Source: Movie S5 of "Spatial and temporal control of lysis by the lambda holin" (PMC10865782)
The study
Lambda ends its infection cycle with three kinds of lysis protein: the holin S105 (makes holes in the inner membrane), the endolysin R (degrades the cell wall) and the spanins Rz/Rz1 (disrupt the outer membrane). The authors use time-lapse microscopy of single E. coli cells to study the basis of lysis morphology.

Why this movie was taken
To follow the holin in living cells with working endolysin and spanins. The cell is an E. coli MG1655 lysogen whose prophage has a defective holin gene (λ900 Sam7), complemented by plasmid-borne S105-GFP. The prophage was induced by heat and samples were taken about 49 min later, near the expected lysis time; the slide was kept at 37°C. One panel: S105-GFP (green) merged with phase contrast (grey). Red EGFP and Phase counters run from about 0 to 202 without a printed unit; whether they are seconds or frame numbers is unsure. GFP series were taken at 1–3 frames/s. The scale bar appears to read 1 µm.

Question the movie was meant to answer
How is the holin distributed in the cell over time, and how does this relate to any change in cell shape or integrity?

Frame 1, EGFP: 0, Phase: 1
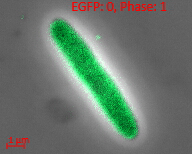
The cell is an induced lambda lysogen near its scheduled lysis time, with its envelope still intact. Lambda is known to dismantle that envelope in order: S105 accumulates in the inner membrane without harming it, then at a set time collapses the membrane potential and assembles into micron-scale holes. These let the endolysin R, until then held in the cytoplasm, reach and cut the peptidoglycan; Rz/Rz1, which span the periplasm, then disrupt the outer membrane, probably by fusing it with the inner one. Here S105-GFP replaces the missing prophage holin while R and Rz/Rz1 remain functional, so the movie can test whether the holin gathers before the cell changes shape, and whether the wall fails where it gathers.

For now the holin has not visibly triggered. S105-GFP extends along the whole cell in a fine-grained, fairly even spread without discrete clusters, as expected for mobile holin dispersed in the membrane. It looks stronger along the flanks than at the poles, fitting a membrane protein seen edge-on, though the phase halo adds brightness there. The wall still holds a smooth, straight rod about 7 µm long, with rounded poles and no bulge or kink, so R has probably not yet reached it.

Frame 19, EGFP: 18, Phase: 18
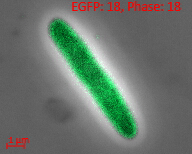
The holin is still in its pre-trigger state: through count 18, S105-GFP stays spread along the whole inner membrane, and no patch of signal persists long enough to count as a cluster. The rod keeps its length, straight sides and rounded poles, so the peptidoglycan is still bearing turgor and R is probably still confined to the cytoplasm. The cell also stays equally phase-dark, which argues against any loss of cytoplasm.

S105-GFP dims by about 15%, gradually and along the whole cell. This is more likely bleaching from repeated exposure than loss of holin, and bleaching could hide any slow synthesis of new holin. The two flanks keep nearly equal signal, so the holin favours neither side of the cell.

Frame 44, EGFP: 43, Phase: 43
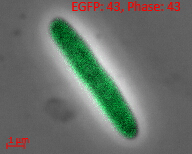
The holin still appears untriggered: S105-GFP remains dispersed along the whole inner membrane, with no lasting cluster. The cell keeps its length, rounded poles and phase-dark interior, so the wall still carries turgor and there is no sign of lost cytoplasm.

S105-GFP fades slowly up to about count 41, as bleaching would produce, then drops by a further 10–15% within one count at 43. The phase halo around the cell weakens in the same count, so this step is probably the cell going out of focus rather than holin leaving the membrane.

At 43 the holin also seems to favour one flank, leaving a bare dark rim along the other and partly around both poles. Both flanks are equally bright, and the whole fluorescence image is displaced by only a small fraction of the cell's width. A brief mismatch between the fluorescence and phase exposures, perhaps because the cell moved, therefore explains it better than holin migrating sideways.

With that rim exposed, the flank shows a shallow dip near midcell. This could be an early division constriction or slight bending as the wall weakens. Without local holin enrichment or deepening, it is not evidence that R has reached the peptidoglycan.

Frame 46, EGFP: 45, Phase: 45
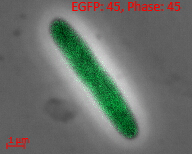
The holin is still dispersed and the envelope still intact, so nothing here suggests that S105 has triggered. The apparent preference for one flank largely disappears within a count or two, leaving S105-GFP equal on both sides and grainy along the whole inner membrane. A real lateral enrichment would have to disperse along the entire length of the cell at once, so the quick reversal supports a brief mismatch between fluorescence and phase.

S105-GFP drops again and one pole looks poorer in holin than the other. The phase halo weakens further while material on the slide beside the cell becomes sharper, so the focal plane has probably moved away from the middle of the cell. The dimming therefore says little about the amount of holin, and the weaker pole is most simply a slight tilt.

The shallow dip near midcell is now less obvious. Because it does not deepen, it gives no support for wall weakening. The rod keeps its length, rounded poles and dark interior, consistent with peptidoglycan that still holds turgor and R still confined to the cytoplasm.

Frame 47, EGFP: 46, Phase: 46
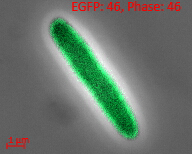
The holin is now clearly seen in the cell envelope, but it probably has not just moved there. Within one count, S105-GFP changes from a diffuse spread to a bright rim along both flanks and, more weakly, around both poles. The cell's halo sharpens and nearby objects blur in the same step, so the focal plane most likely returned to the middle of the cell, where the inner membrane is viewed edge-on. A sudden recruitment of holin to the membrane is possible but would not explain those changes.

The rim is nearly continuous, with slightly stronger stretches but no discrete cluster, fitting holin still dispersed in the membrane before triggering. The rod keeps its length, straight form and dark interior, so the wall still bears turgor.

Total S105-GFP signal rises by about 60% in this single count, far faster than new holin could be made. The drop just before was therefore mostly lost focus, and the holin pool itself has probably changed little.

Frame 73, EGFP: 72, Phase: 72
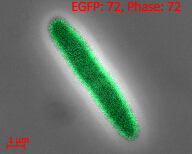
The holin remains dispersed and the cell is still waiting for the trigger. From count 46 to 72, S105-GFP keeps lining both flanks and, more weakly, the poles. Brighter stretches along the flanks come and go within a few counts, so none is a stable raft of the kind thought to form when the holin triggers. The weaker signal between the flanks is probably out-of-focus holin in the membrane above and below. The rim's persistence fits a lasting change of focus at count 46, though it does not by itself exclude recruitment. Signal now fades slightly while the rim stays sharp, so bleaching does contribute.

The rod keeps its length, rounded poles and dark interior, so the wall still bears turgor and R is probably still confined. A very shallow waist near midcell comes and goes in clarity but does not deepen or gather holin. It is more likely a stalled division site than wall damage; lambda's Kil protein is known to inhibit FtsZ.

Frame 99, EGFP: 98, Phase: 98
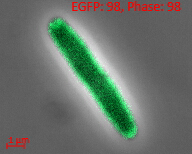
The cell contracts slightly and S105-GFP brightens at its poles, the first sign that the inner membrane is no longer in its resting state. From about count 83 the phase-dark body shrinks, by 98 roughly 3% in length and 6–7% in width, and its interior darkens. The holin rim narrows too, while material on the slide beside the cell keeps its focus. A real loss of water and turgor is therefore a better reading than refocusing, though a small lift or tilt of the cell is not excluded.

The poles had been the weakest part of the rim. One pole starts to brighten at about 85, equals the flanks by 89–90 and is about a quarter brighter by 98; the other starts near 92 and passes the flanks by 97. New synthesis would hardly build these caps so fast. As they form, the cytoplasm's dark edge draws back slightly from the pole. Inner membrane probably comes away from the polar wall there, and the slack membrane gathers more S105-GFP into view. Active recruitment or early rafts remain possible. In the paper's other S105-GFP movie, a much clearer polar gap and cap also appear while the cell shortens.

S105-GFP still lines the flanks, and the rod has rounded poles and no bulge. Leakage of ions through holin could cause the shrinkage, but nothing here reports membrane potential or R release. The shallow midcell waist attracts no holin.

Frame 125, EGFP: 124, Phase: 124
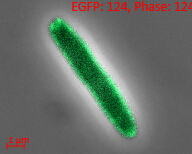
The cell stops contracting and both poles hold a lasting excess of S105-GFP, but the holin has not collapsed into large rafts. Contraction ends by about count 103, with the rod some 3–4% shorter and 7% narrower than at 80 and at its darkest. The two caps are equally strong at 102–106. The first then strengthens to about one and a half times the flank signal near 115, while the other weakens to about 1.2 times by 124, so one pole ends richer than the other.

Each cap fills the end of the cell to a depth of a few tenths of a micrometre, where the cytoplasm has become less dark. That fits inner membrane drawn back and folded at both poles as cell volume fell. The share of signal near the poles rises enough that membrane or holin must have gathered there; attraction to curved, cardiolipin-rich polar membrane is another possible cause, but would not explain the shrinkage. My suggestion of early rafts was therefore premature.

S105-GFP also keeps lining both flanks. A stretch on one flank stays about 10% brighter for tens of counts, too weak to call a raft. The rod keeps its rounded poles and the midcell waist does not deepen, so there is no visible sign that R has cut the wall.

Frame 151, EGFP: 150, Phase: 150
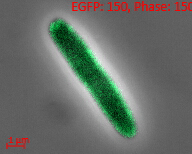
The polar holin pool slowly declines while the cell begins to refill. S105-GFP at the stronger cap falls from about 1.4 to 1.3 times the flank signal by 150 and tends to favour one shoulder of the pole; the opposite cap falls to flank level. The rod keeps its length to within about 1% but widens by roughly 3%, and its interior becomes slightly less dark. The caps thus weaken as the cell slowly regains width, as expected if they were slack inner membrane that swelling pulls flat. Holin could instead be diffusing back along the membrane; uniform bleaching should not by itself change the ratio of pole to flank.

The membrane just behind the stronger cap looks poorer in holin than midcell. It may be supplying the cap, but the narrowing pole also places less out-of-focus membrane there, so local depletion is unproven. Flank signal grows a little patchier, with two stretches on one side 10–15% brighter for tens of counts, still far from a large raft.

The rod keeps rounded poles and dark contents, with no bulge at the enriched pole. The envelope is still closed, so polar holin enrichment alone has not led to visible wall failure.

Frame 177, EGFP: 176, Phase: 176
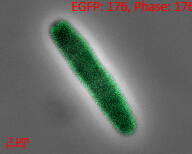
The cell is now swelling in width, the first sign that the wall may be yielding. The rod broadens by about 7% between counts 150 and 176, and both the phase outline and the holin rim show it. Shortening follows, slowly from about 160 and faster after 166, and reaches only 2–3% by 176. Width therefore grows before and more than length falls, so the cell is gaining volume. The interior becomes less dark as it does so, as expected if water is diluting the cytoplasm, though slight leakage would look similar. Turgor loss alone should shrink width as well as length. Broadening fits peptidoglycan that has begun to soften, probably because R is cutting it, while osmotic pressure remains. Material on the slide stays equally focused, and a tilt would not widen the rod.

S105 has not formed a visible large raft beforehand. Its polar cap weakens from 1.3 to about 1.2 times the flank signal and the opposite pole stays slightly below the flanks, while the rim dims, partly by bleaching. Triggering may therefore have occurred through assemblies too small or scattered to resolve. A thin dark crescent begins to show outside the holin at the stronger pole; at this width it could be slight inner-membrane retraction or a small image mismatch.

The contents remain much darker than the surroundings, so bulk cytoplasm has not escaped and the outer membrane probably still holds.

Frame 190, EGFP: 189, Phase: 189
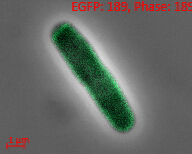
The cell is now clearly being reshaped, and the wall is probably losing its grip while the cell is still closed. In these 13 counts the rod shortens by a further 5% as both poles draw inward and become blunter, and it widens by another 9%, to about 1.4 µm. Both rates rise steadily. The gain in width outweighs the loss in length, so the cell is probably still gaining volume, and its interior keeps becoming less dark. This strengthens the case for R cutting peptidoglycan along much of the cell while pressure inflates the softened rod. No single site balloons, and the shallow midcell waist does not open.

In the paper's thioflavin T movie of another lambda-infected cell, a comparable shortening and widening precedes rupture, so this is probably not caused by the GFP tag.

S105-GFP still shows no large raft. It lines the flanks in uneven patches and also both blunting poles, where by 189 the two ends are similar and slightly brighter than the flanks.

The dark crescent outside the holin at the stronger pole persists, with a thinner one at the opposite end. Rims at both ends fit a simple image shift poorly; local inner-membrane retraction is possible, but the gap is below what can be resolved. The contents stay well contained, so the outer membrane probably still holds and the spanins have not visibly completed lysis.

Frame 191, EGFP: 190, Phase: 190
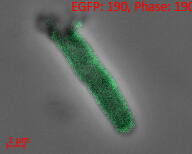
The cell lyses: the envelope at one pole bursts open within a single count, and turgor drives cytoplasm out. That pole's rounded end is replaced by two flared lips with dark, ragged material, probably escaping cytoplasm and torn envelope. The remaining rod turns greyer and its halo weakens as it loses mass. It also narrows by about a tenth, as expected when a stretched wall recoils after pressure release. For contents to escape, both membranes and the wall must be breached there, consistent with R cutting peptidoglycan and Rz/Rz1 removing the outer membrane as the last barrier, though neither is labelled.

The breach is at the pole that earlier held somewhat more S105-GFP. The match is suggestive at most: both poles had gained holin, and just before the burst they no longer differed clearly. S105-GFP still lines the flanks, and the bright tuft on one lip is probably folded or torn membrane rather than a raft.

The opposite pole and sidewalls keep their outline, so the wall away from the breach has not yet collapsed, although a small pale pocket already appears at the tip of the intact pole.

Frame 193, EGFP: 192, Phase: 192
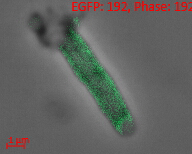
The burst cell keeps emptying through the broken pole, and its inner membrane now appears to be coming away from the rest of the envelope. The breach widens as its two lips part. One lip swings outward as a dense curved flap, joined to the rod by only a thin strand and nearly free of S105-GFP except at its tip. It is therefore probably expelled cytoplasm with torn envelope carrying some inner membrane. The rod greys further, but more slowly than in the initial burst.

At the intact pole, S105-GFP withdraws over these two counts behind a concave edge, leaving a larger grey, holin-poor pocket inside a still-rounded outline. A simple image offset would not produce that curve. The inner membrane has probably peeled inward as pressure was lost, while the remaining wall and outer membrane hold their shape. Only the outer layers of this pole are therefore preserved. The flank signal also looks less rim-like, perhaps from membrane folding or vesiculation, with no large raft.

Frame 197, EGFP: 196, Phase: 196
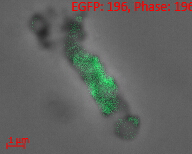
The emptied cell now collapses as a rod, so its wall can no longer hold shape even away from the breach. The pole opposite the breach first rounds up, by count 194, into a sphere about 1.3 µm across, then is left joined to the body by only a thin grey strand. Over the next two counts the S105-GFP-rich body shrinks to about two-thirds of its length, most of it between 194 and 195, and one flank buckles inward near midcell.

R had therefore probably weakened peptidoglycan along much of the cell, as the swelling before the burst suggested, and loss of pressure exposed it.

The sphere carries little S105-GFP apart from one patch, so it is probably mostly outer membrane with scraps of inner membrane, rounded by membrane tension. The strand at the broken end is similarly holin-poor. S105-GFP brightens along the buckled flank as the body contracts while its total hardly changes, which better fits inner membrane folding and stacking than late holin rafts.

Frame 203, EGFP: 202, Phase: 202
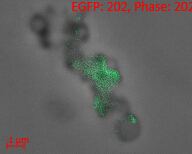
The dead cell's wall no longer holds any rod shape, and its membranes are relaxing into separate folds and vesicles. The S105-GFP-rich body kinks and crumples into lobes, fastest up to about count 199, and a waist nearly free of holin then sets off its end nearest the sphere. Endolysin R has probably cut the peptidoglycan so extensively that membrane tension and adhesion now dictate shape.

A clear, holin-free bleb swells in the buckled flank, the grey strand beside the sphere bulges outward, and the material at the broken end rounds into a ring. These are probably mostly outer membrane. The sphere becomes smoother and slightly larger while its S105-GFP shrinks to a spot near the strand, supporting trapped scraps of inner membrane. If the spanins had fused the membranes everywhere, mobile holin should have spread into these blebs; fusion was probably local, or holin is immobilized.

Total S105-GFP falls by about 40% over these six counts, much faster than the earlier bleaching. Inner membrane is probably leaving the focal plane or dispersing, so holin seen here is incomplete. Bright S105-GFP follows the folds and remains poor evidence for rafts. Overall, transient polar holin caps preceded the polar burst, but their causal role remains unproven.

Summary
Lambda opens its host in order: S105 permeabilizes the inner membrane, R then cuts the peptidoglycan, and Rz/Rz1 remove the outer membrane as the last barrier. S105-GFP is first spread along the whole cell; a loss of focus at 43–45 and its recovery at 46 show it as a rim on both flanks. From about 83 to 103 the cell contracts by 3–4% in length and 7% in width and darkens. S105-GFP brightens at one pole from about 85 and at the other from about 92; the caps are equal at 102–106, and later one is stronger. They then weaken while the cell slowly widens. The rod goes on to swell: by 189 it is about 16% wider and 8% shorter than at 150, with a paler interior and blunt poles, probably because R is softening the wall while osmotic pressure remains. Between 189 and 190 one pole bursts and cytoplasm escapes. By 192 the inner membrane has withdrawn at the other pole; by 194 that pole has become a sphere, and by 202 the body has crumpled into folds and vesicles. Holin triggering, R and the spanins are inferred, not seen.

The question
The movie answers it partly. S105-GFP is dispersed, then gathers at both poles (98, 124) together with a slight contraction of the cell, and no large stable raft is resolved before lysis. Because the cytoplasm's edge draws back from the poles as the caps form, they may be slack inner membrane rather than recruited holin. In the paper's other S105-GFP movie (S6), polar caps likewise brighten beside an evident polar gap as the cell shortens. The wall appears to yield gradually (150–189), and the breach comes at the pole that had held more holin for most of the preceding interval (190). However, both poles had caps, they were similar just before the burst, and this is one cell, so the match could be chance. Bleaching, focus changes and blur could hide small rafts, and no marker reports membrane potential or R release. Bright patches after lysis (202) mostly follow folded membrane, so they say little about triggering.

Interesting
1. The cell swells sideways before bursting. Width rises before and more than length falls, so volume grows: R may soften the wall while water enters, giving a brief window between wall damage and rupture. Confidence is moderate; width, length and the holin rim agree and nearby material stays in focus. A lambda-infected cell in Movie S7, stained with thioflavin T (a dye that responds to bacterial membrane potential, PMC10679866), shortens by about 12% and widens by about 16% before rupture, after the dye signal begins to rise. Test: track dimensions with a potential dye and a labelled wall, comparing R-defective cells.

2. Polar holin caps appear with cell contraction. Ion leakage through S105 could lower turgor and pull the inner membrane off the poles; local recruitment, for instance by cardiolipin, is the alternative. Confidence is moderate for the link in time, low for the cause. Test: image S105-GFP with a second inner-membrane protein and an outer-membrane marker, and compare a non-triggering S105 mutant and osmotic shock; score breach sites against cap strength in many cells.

3. The sphere and blebs carry little S105-GFP. They may be mostly outer membrane, with spanin fusion local or holin immobilized. Confidence is moderate for their composition, low for the cause. Test: label an outer-membrane protein and a second inner-membrane protein, and compare Rz/Rz1 mutants.

